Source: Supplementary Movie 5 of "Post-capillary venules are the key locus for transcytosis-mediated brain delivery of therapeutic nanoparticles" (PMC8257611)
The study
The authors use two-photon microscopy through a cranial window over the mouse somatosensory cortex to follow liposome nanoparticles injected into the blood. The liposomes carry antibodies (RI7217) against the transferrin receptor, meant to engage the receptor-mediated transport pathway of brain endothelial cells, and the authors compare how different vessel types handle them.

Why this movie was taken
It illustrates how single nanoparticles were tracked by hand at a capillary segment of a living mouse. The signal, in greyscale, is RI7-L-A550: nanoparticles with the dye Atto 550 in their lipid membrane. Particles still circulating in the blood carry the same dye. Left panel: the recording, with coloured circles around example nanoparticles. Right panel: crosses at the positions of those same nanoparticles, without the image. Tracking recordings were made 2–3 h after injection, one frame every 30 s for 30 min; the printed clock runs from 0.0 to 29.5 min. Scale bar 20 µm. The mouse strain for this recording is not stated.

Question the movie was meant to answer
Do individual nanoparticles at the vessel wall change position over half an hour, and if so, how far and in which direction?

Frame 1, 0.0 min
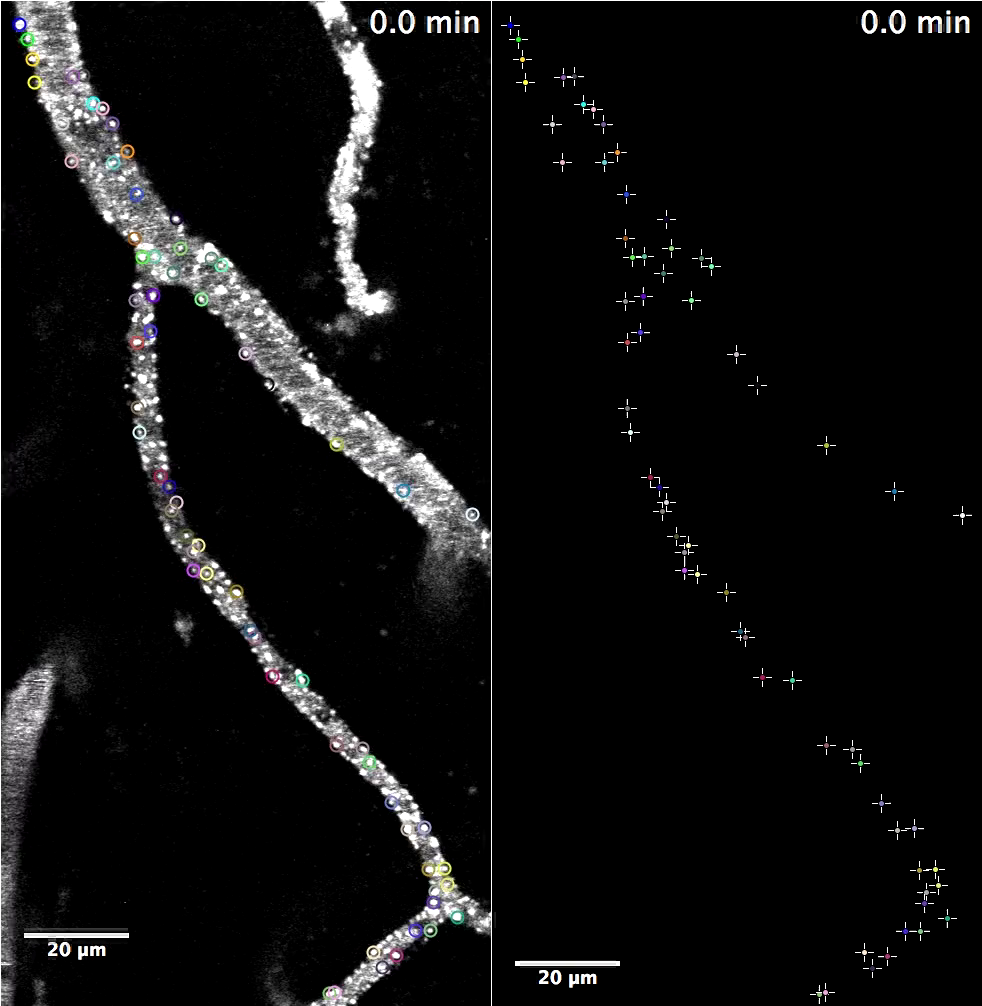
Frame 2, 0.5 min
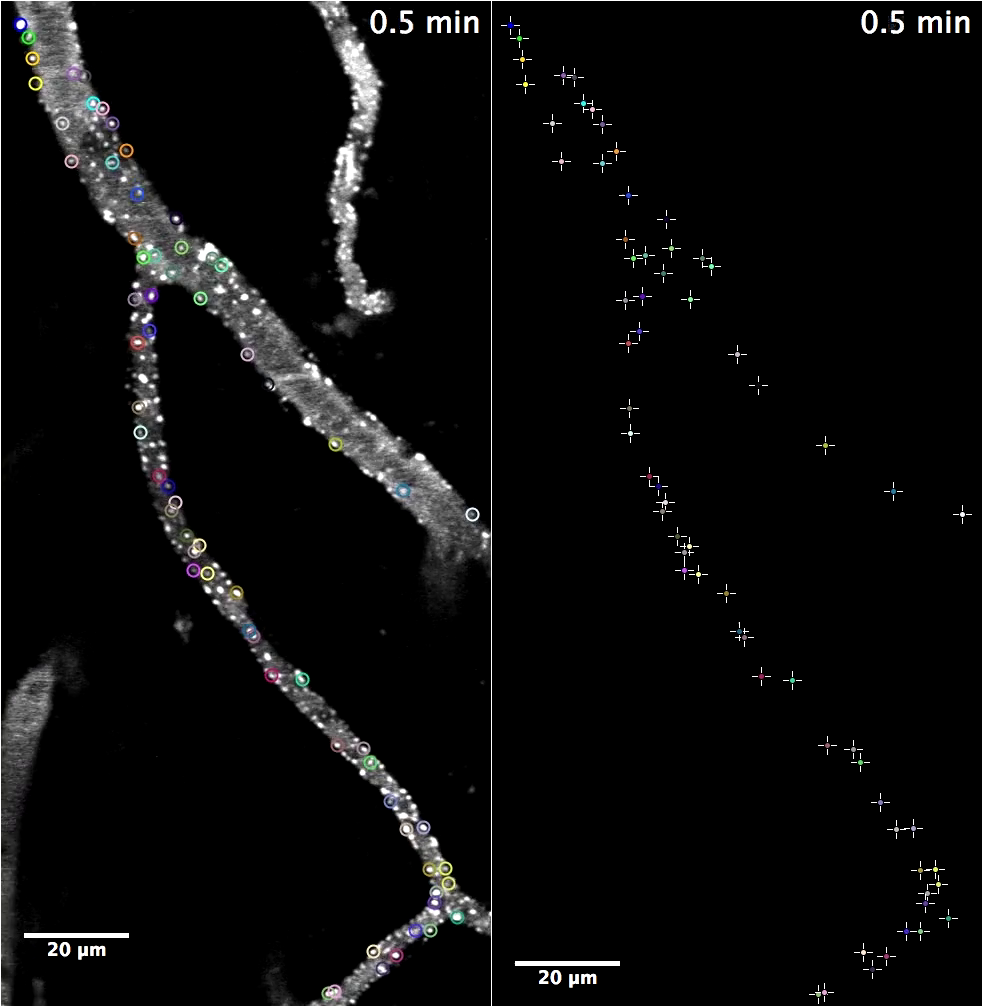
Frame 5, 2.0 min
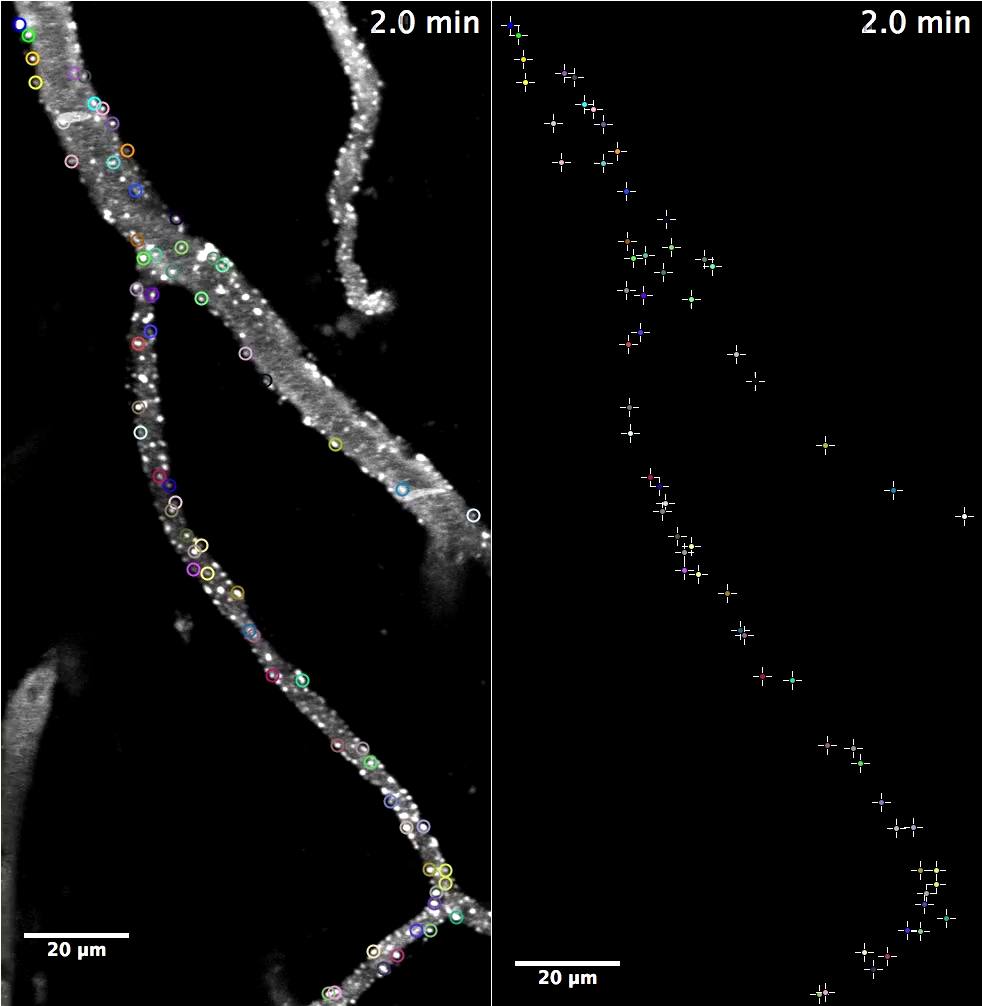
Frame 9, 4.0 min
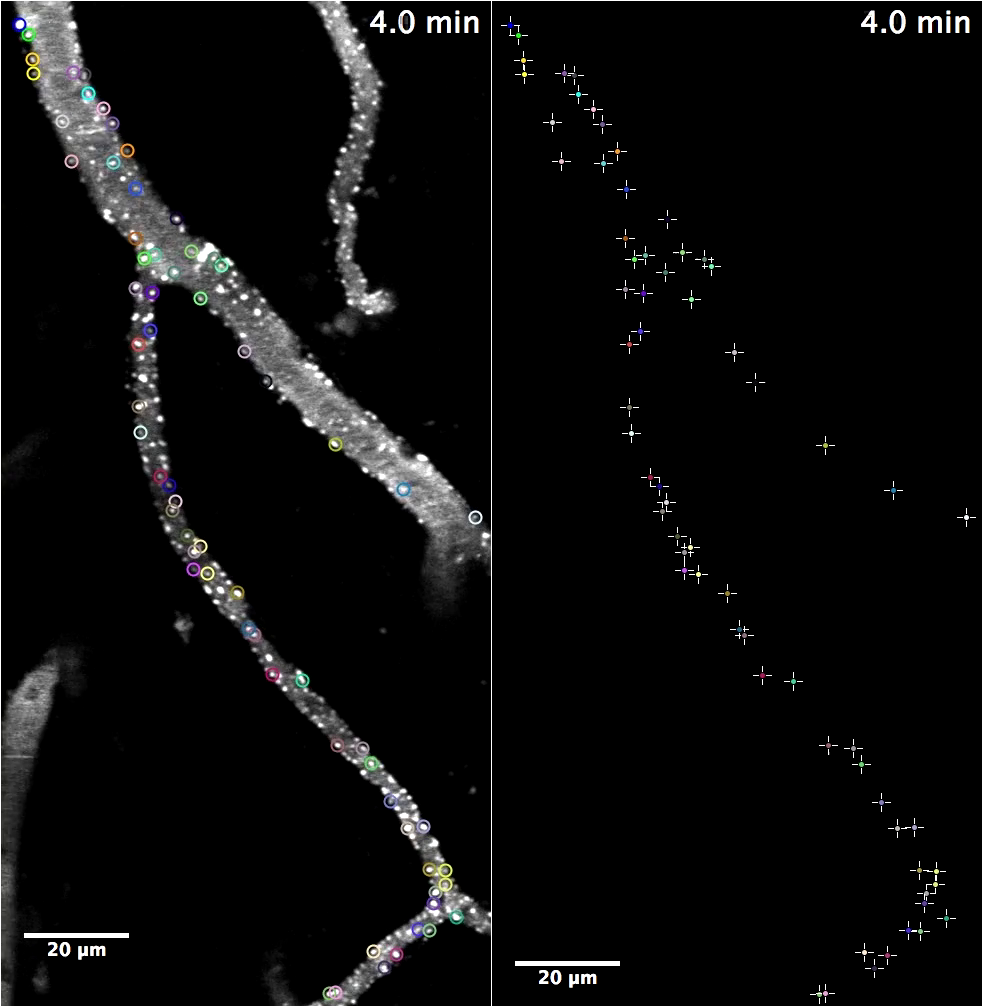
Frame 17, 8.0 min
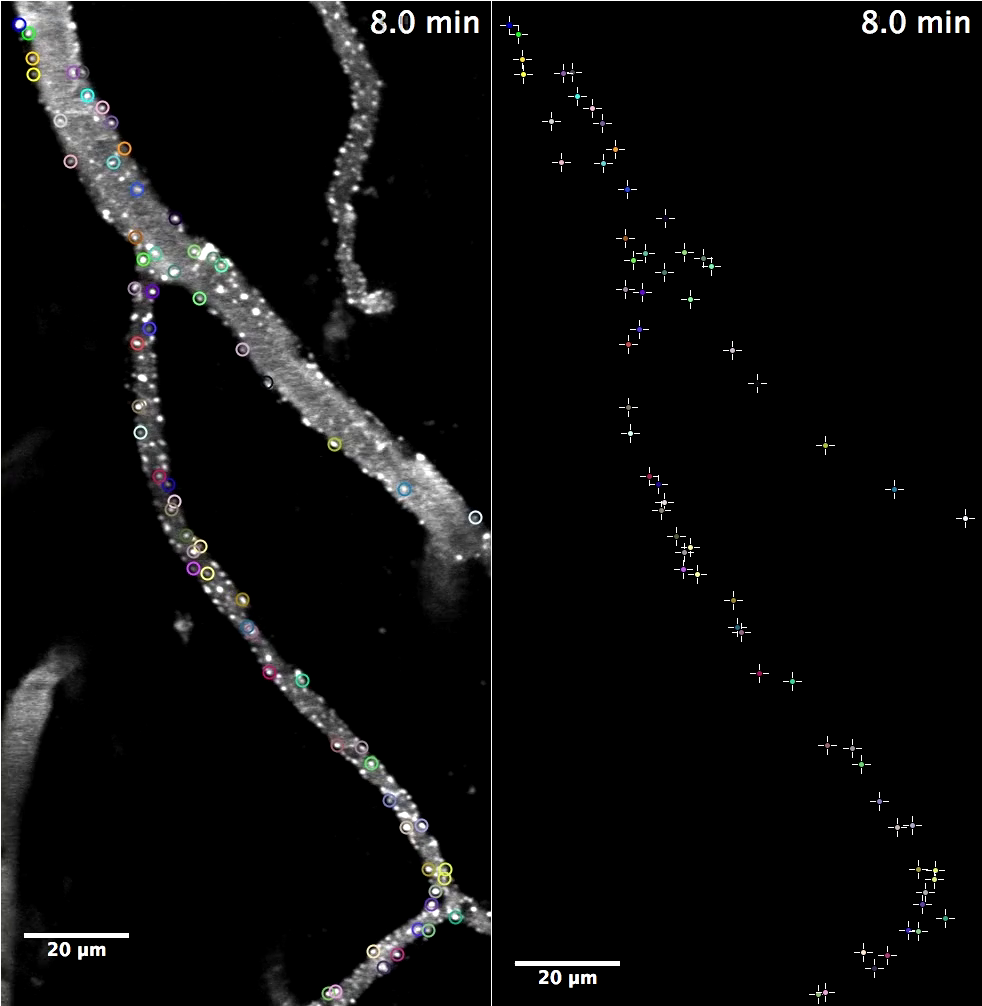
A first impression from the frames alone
One capillary nearly stalls twice in half an hour while the wide vessel beside it keeps flowing. Seen: bright luminal patches hold their places until 1.5 min and have dispersed by 2.0 min, leaving wall puncta against a dim, even lumen. From about 22.5 min the lumen again splits into bright and dark stretches, and bright columns creep at about 0.07 µm/s or less and are still trapped at 29.5 min. The wide vessel meanwhile shows changing single-frame streaks. Known: capillary blood normally moves around a millimetre per second, and cortical stalls can recur in the same capillary. Inference: the stall exposes this stretch of endothelium to a fixed pool of liposomes under almost no shear for minutes, which could change binding or uptake. The background does not mention stalls.

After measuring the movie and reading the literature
One brain capillary nearly stops; its neighbours keep flowing
One small brain vessel in this movie slows to a near stop in the last seven minutes, and probably also at the start, while two neighbouring vessels keep flowing; no extra nanoparticle binding to its wall was found after the first pause.

Not shown, first: nothing here measures blood speed, identifies the blocking cell or proves that flow stopped. Those need line scans and labelled cells.

What is seen is nevertheless clear. In 1 of 3 vessels measured, bright and dark columns drift along the capillary from about 22 min and slow from roughly 0.07 µm/s; the lower column stops by 28.5 min and the upper one still creeps at 0.03 µm/s. The lumen pattern persists between frames (0.85, 0.55) while the wide vessel (0.44, 0.15) and the tracked capillary (0.55, 0.25) change quickly, as this same capillary did in mid-movie. A stalled or nearly stalled capillary is by far the best reading. The early episode is weaker: four frames, the first with different noise, patches that partly change, and a lag test that does not separate it from the wide vessel. Brightness takes 7-10 min to settle. So 'twice' is probable, about 65%.

The first reader then inferred a fixed pool of liposomes that could alter binding. After the first episode wall puncta went from 54 to 51 here and from 121 to 113 in the flowing capillary: no gain, in one episode. The authors say the same from their own recordings. During a stall, glare prevents counting.

The trapped column brightens to saturation. With one dye, loss of red cells is enough to explain this. I looked for enrichment in two-colour movies. In Movie 3, one capillary without red-cell bands rose from 1.20 to 2.07 times the red/green ratio of eight flowing segments over 45 min, and was back at 1.08 in the next frame; no flowing segment passed 1.41. But this is 1 of 3 stall-like segments; a second reached 1.54 and a third 1.15. In Movie 6, a stall by the authors' account, one stretch fell slightly and three rose 8 to 24%. Green also dropped when the red segment cleared, so depth or calibre may contribute. The build-up is therefore a lead (0.3), and its mechanism, plasma leaking past cells that hold liposomes back, is untested here; the authors' Response Fig. 6 already shows that selective hold-up.

Recurrent stalls in a subset of capillaries are established (PMC10495839; PMC12340613), and the source paper reports stalled capillaries, though not this one, which is cropped from Fig. 5b. The observation is real and ordinary. Worth doing: dual-dye, unsaturated recordings of many stalls before, during and after release.

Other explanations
1) Another vessel or focus change (about 3%): outline stays 28-31 px at y=150 and puncta stay in place. Against me: outline in the narrow lower stretch varies 15-24 px, so a small calibre or focus change is not excluded.
2) Display or temporal smoothing (about 5% late, about 20% early): the same processing leaves two other vessels at lag-1 0.44-0.55 against 0.85; early frames cannot be separated.
3) Global fall in perfusion (about 5%): thin capillary unchanged. Against me: wide-vessel fluctuation falls from 18.7 to 10.6.
4) Imaging-induced or thrombotic block as the cause (about 15%): untestable.
5) Brightening by red-cell exclusion alone (about 60% here) versus liposome enrichment (about 40% here). Movie 6, a real stall, shows red/green 1.05 to 1.00, 1.15 to 1.24, 1.06 to 1.26, 1.15 to 1.43 in four stretches: one falls, three rise modestly; wall puncta or green fading could explain the rises.
6) Movie 3 red rise as diffuse wall signal, depth or focus change (about 25%): it vanished in one 7.5-min step, but green also fell 84 to 61.

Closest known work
Nearest: PMC8257611 (source, opened by passages): stalled capillaries, particles held back while dextran passes, no extra binding. Left as new: only this further vessel, which probably stalls twice, and one measured rise in liposome/dextran ratio.
PMC10495839 (opened by passages): a subset of capillaries stalls repeatedly, most under 8 s. Same: recurrence. Differs: no particles; this stall lasts minutes.
PMC12340613 (opened by passages): stalls can last minutes and recur in the same capillaries. Differs: oxygen measured.
PMC8962364 (opened by passages): stalling after pericyte loss.
PMC13681361, PMC8754422, PMC8395146: search openings only, not opened.

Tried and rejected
First wide-vessel line missed the vessel, redone. Background autocorrelation was useless as a smoothing test. Streak decay was mixed. The Movie 6 cell kymograph was spoilt by inset frames. Movie 3 lines in checks were partly misplaced; a coordinate grid and traced centrelines replace them. In my first report I gave post-stall puncta as 54 to 50 and 119 to 111-113 and the late fall as 54 to 42 and 119 to 95; aligned to the same frames they are 54 to 51 and 121 to 113, and over frames 2-60 61 to 42 (-31%) and 129 to 95 (-26%). Part of the extra loss is lumen glare. I also called the pooled particles 'flushed with little wall deposit'; a red clump is visible near that segment's junction at 120 min, so that is withdrawn; its puncta, 0.83 and 0.60 per µm at 75 and 120 min, lie within the flowing range.

